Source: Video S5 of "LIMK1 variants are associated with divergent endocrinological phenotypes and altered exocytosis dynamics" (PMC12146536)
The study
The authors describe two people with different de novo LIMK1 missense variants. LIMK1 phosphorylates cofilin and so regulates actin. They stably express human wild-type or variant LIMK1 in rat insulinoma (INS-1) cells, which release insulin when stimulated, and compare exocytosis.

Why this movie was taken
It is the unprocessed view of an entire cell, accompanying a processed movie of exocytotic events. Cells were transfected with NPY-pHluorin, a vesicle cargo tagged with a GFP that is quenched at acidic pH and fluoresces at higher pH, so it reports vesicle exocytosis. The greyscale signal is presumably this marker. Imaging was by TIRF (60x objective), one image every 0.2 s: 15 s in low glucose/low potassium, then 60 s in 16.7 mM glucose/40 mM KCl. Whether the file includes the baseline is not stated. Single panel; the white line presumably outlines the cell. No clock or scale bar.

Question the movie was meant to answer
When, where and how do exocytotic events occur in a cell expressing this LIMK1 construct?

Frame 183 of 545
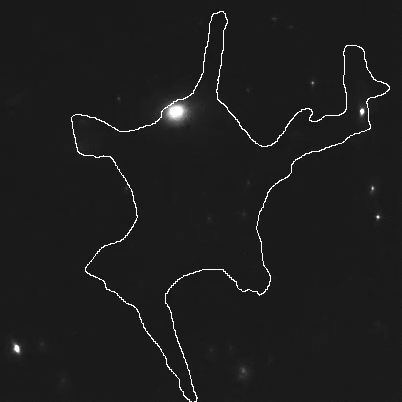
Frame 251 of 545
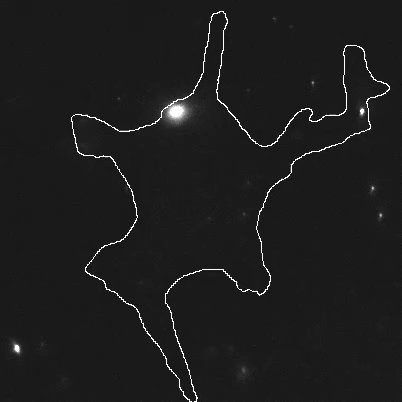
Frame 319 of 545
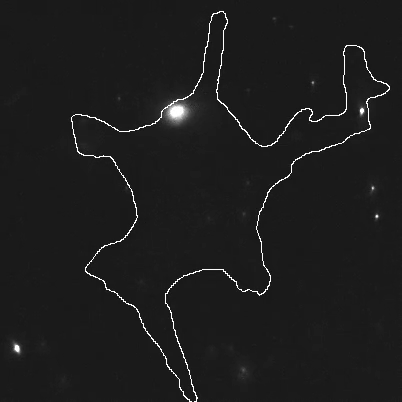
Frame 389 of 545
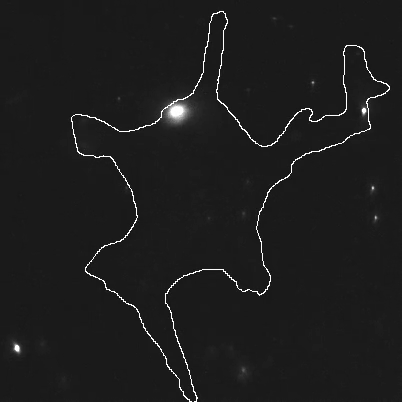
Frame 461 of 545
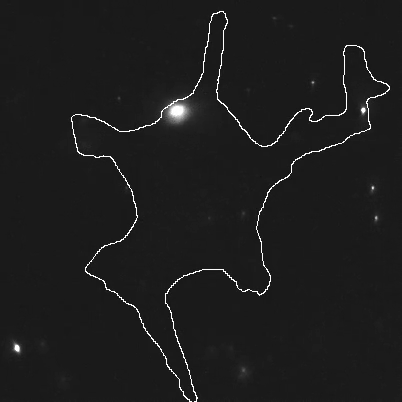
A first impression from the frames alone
Compartments that light slowly, persist for many seconds, then vanish quickly, two of them after a rise. Seen, partly from earlier frame-level notes: the lower body spot appears by about 150, climbs for roughly 10 s, holds to about 483, brightens for two frames and is gone by 489. The tip spot is detectable by about 362, rises to a peak at 440-446 and is lost by 451. The upper body spot, clear by 178, halves near 396. Established: opening of a fusion pore should unquench pHluorin almost at once. Inference: slow entry, long hold, late boost and rapid loss could be a partly neutral or narrow-pore granule whose pore finally widens, a slow mode that short-event detectors would miss. Movement of a weakly acidic compartment in and out of the TIRF layer fits equally well.

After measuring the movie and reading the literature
Slow-lit granules hold their glow, then vanish
In one insulin-secreting cell, three tiny spots of a release-reporting dye stayed lit for roughly 27 to 69 seconds and then faded, two of them within about a second and a half; two of the three are the very spots the authors show as slow release events, in a clip that stops before they end, and whether they really released their contents was not tested.

Three spots in one stimulated insulin-secreting cell light up and stay lit for a long time. A spot in the body grows over roughly ten seconds, holds its place and glow, brightens slightly and is gone in about a second (frames ~146-490). Its neighbour comes on in about two seconds, halves at 395-397 and lingers to ~430. A third, near the process tip, climbs from ~316, doubles at 436-440 and is lost by 451. So all three persist, but only two enter slowly, and only those two brighten before a quick loss. Fixed spots outside the cell stay flat. Video compression freezes blocks, so the steps and the size of the lower boost are not to be trusted.

The tests that would settle the cause are missing. The study used a red cargo tag that ignores pH, but it is not in the file. Spread of cargo at the moment of loss is clear in none of the three. Relighting at the vacated sites gave no clear answer.

The two body spots are already in the paper's own Video S2, a zoomed crop of this cell: spacing, two brief events and the buffer change match at a lag near 12 frames, though the lower trace alone fits better at 0-4. This fixes the file as Gly511Ala. The paper reports slow, dim, longer events, with a mean near 15 s. At either lag, S2 stops before any of the three spots ends. Seen here and not there: the endings, and the tip spot.

What are they? In the final whole-cell brightening, which looks like ammonium neutralisation (inference), granules reach brightness levels that the spots had already reached. With the published ninefold gain, a fully acidic granule drifting into view would be too dim. A partly neutral one would not, and one spot lit before the stimulus behaves like that, rising nearly threefold at the end. A restricted pore that finally widens remains the leading reading at about 0.5. A moving closed compartment is close behind at 0.3.

Nor is the pattern special to the variant: wild-type Video S1 holds two similar events. In Ala43Thr movies the counterparts are weak, pre-stimulus or gradual. Brightening before sudden cargo loss, and holds over ten seconds, are known in beta-cell lines.

So the observation stands with corrections and the mechanism cannot be told. The useful remainder is modest: the paper's example clip ends before its own long events do. Whether the published durations are cut short too is inference.

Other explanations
1. Closed, partly neutral compartment moving in and out of the TIRF layer, 0.3. For: slow entry, no clear spread, and the (218,208) spot showing such compartments can be seen (n=1). Against: fixed xy position, loss in ~1-1.4 s in 2 of 3, slow fading is the published mark of undocking (PMC11795275).
2. Kiss-and-run with re-acidification, 0.15; best for the upper spot (half-loss, then slow residue). Against: no punctum relights at the lower (4th percentile) or upper (13th) site; but the tip is 44th and both brief-event sites are 78th-81st, so the test does not discriminate.
3. Artefact for existence of the spots, 0.03; probable for the staircase and possible for the lower spot's two-frame boost (+20% core, +12% integrated).
4. A mode specific to Gly511Ala: not supported; 2 similar events in the one wild-type movie.

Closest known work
Nearest: PMC12146536 (source; opened passages, Figure 4, videos): same cell, same two spots, long dim events. Left as new: their endings after the clip stops, the late tip spot, and the similar shapes in wild-type S1.
PMC6557626 (opened passages): insulin granules brightening before sudden NPY loss, read as a restricted pore. Same rise-then-loss; mean release 0.87 s control, threefold with forskolin; other probes.
PMC5661106 (opened passages): MIN6 VAMP2-pHluorin spots >10 s without spread, read as kiss-and-run. Same long hold; membrane tag, no boost.
PMC8083903 (opened passages): INS-1 rise, slow rise, plateau, decay and kiss-and-stay; membrane tag, 291 Hz.
PMC4474633 (opened passages): NPY-pHluorin in INS-1, ~9-fold gain on neutralisation.
PMC7930027 (opened introductory passages): SEP too dim in acidic vesicles to show docking.
PMC7890040, PMC11795275 (opened passages): final ammonium pulse as routine; slow fade marks undocking.

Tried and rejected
- Focus or lamp: fixed spot flat after ~125.
- Repeated frames: no identical whole-frame pair, but blocks are held.
- Spread at loss: absent in lower, none measurable in upper, weak in tip. Tip Gaussian fits unusable because of the outline.
- Relighting at vacated sites: low at 2 of 3, but brief-event sites scored high, so inconclusive.
- Near-neutral argument: tip plateau failed (1.2), tip peak used; brief events dimmer; (218,208) is a counterexample.
- Lag: lower trace best at 0-4, others at ~12-14.
- S6 was first described as brief or fading only; a check also shows one weak ramp, now reported. S1 trace d is noise. S4 not traced.

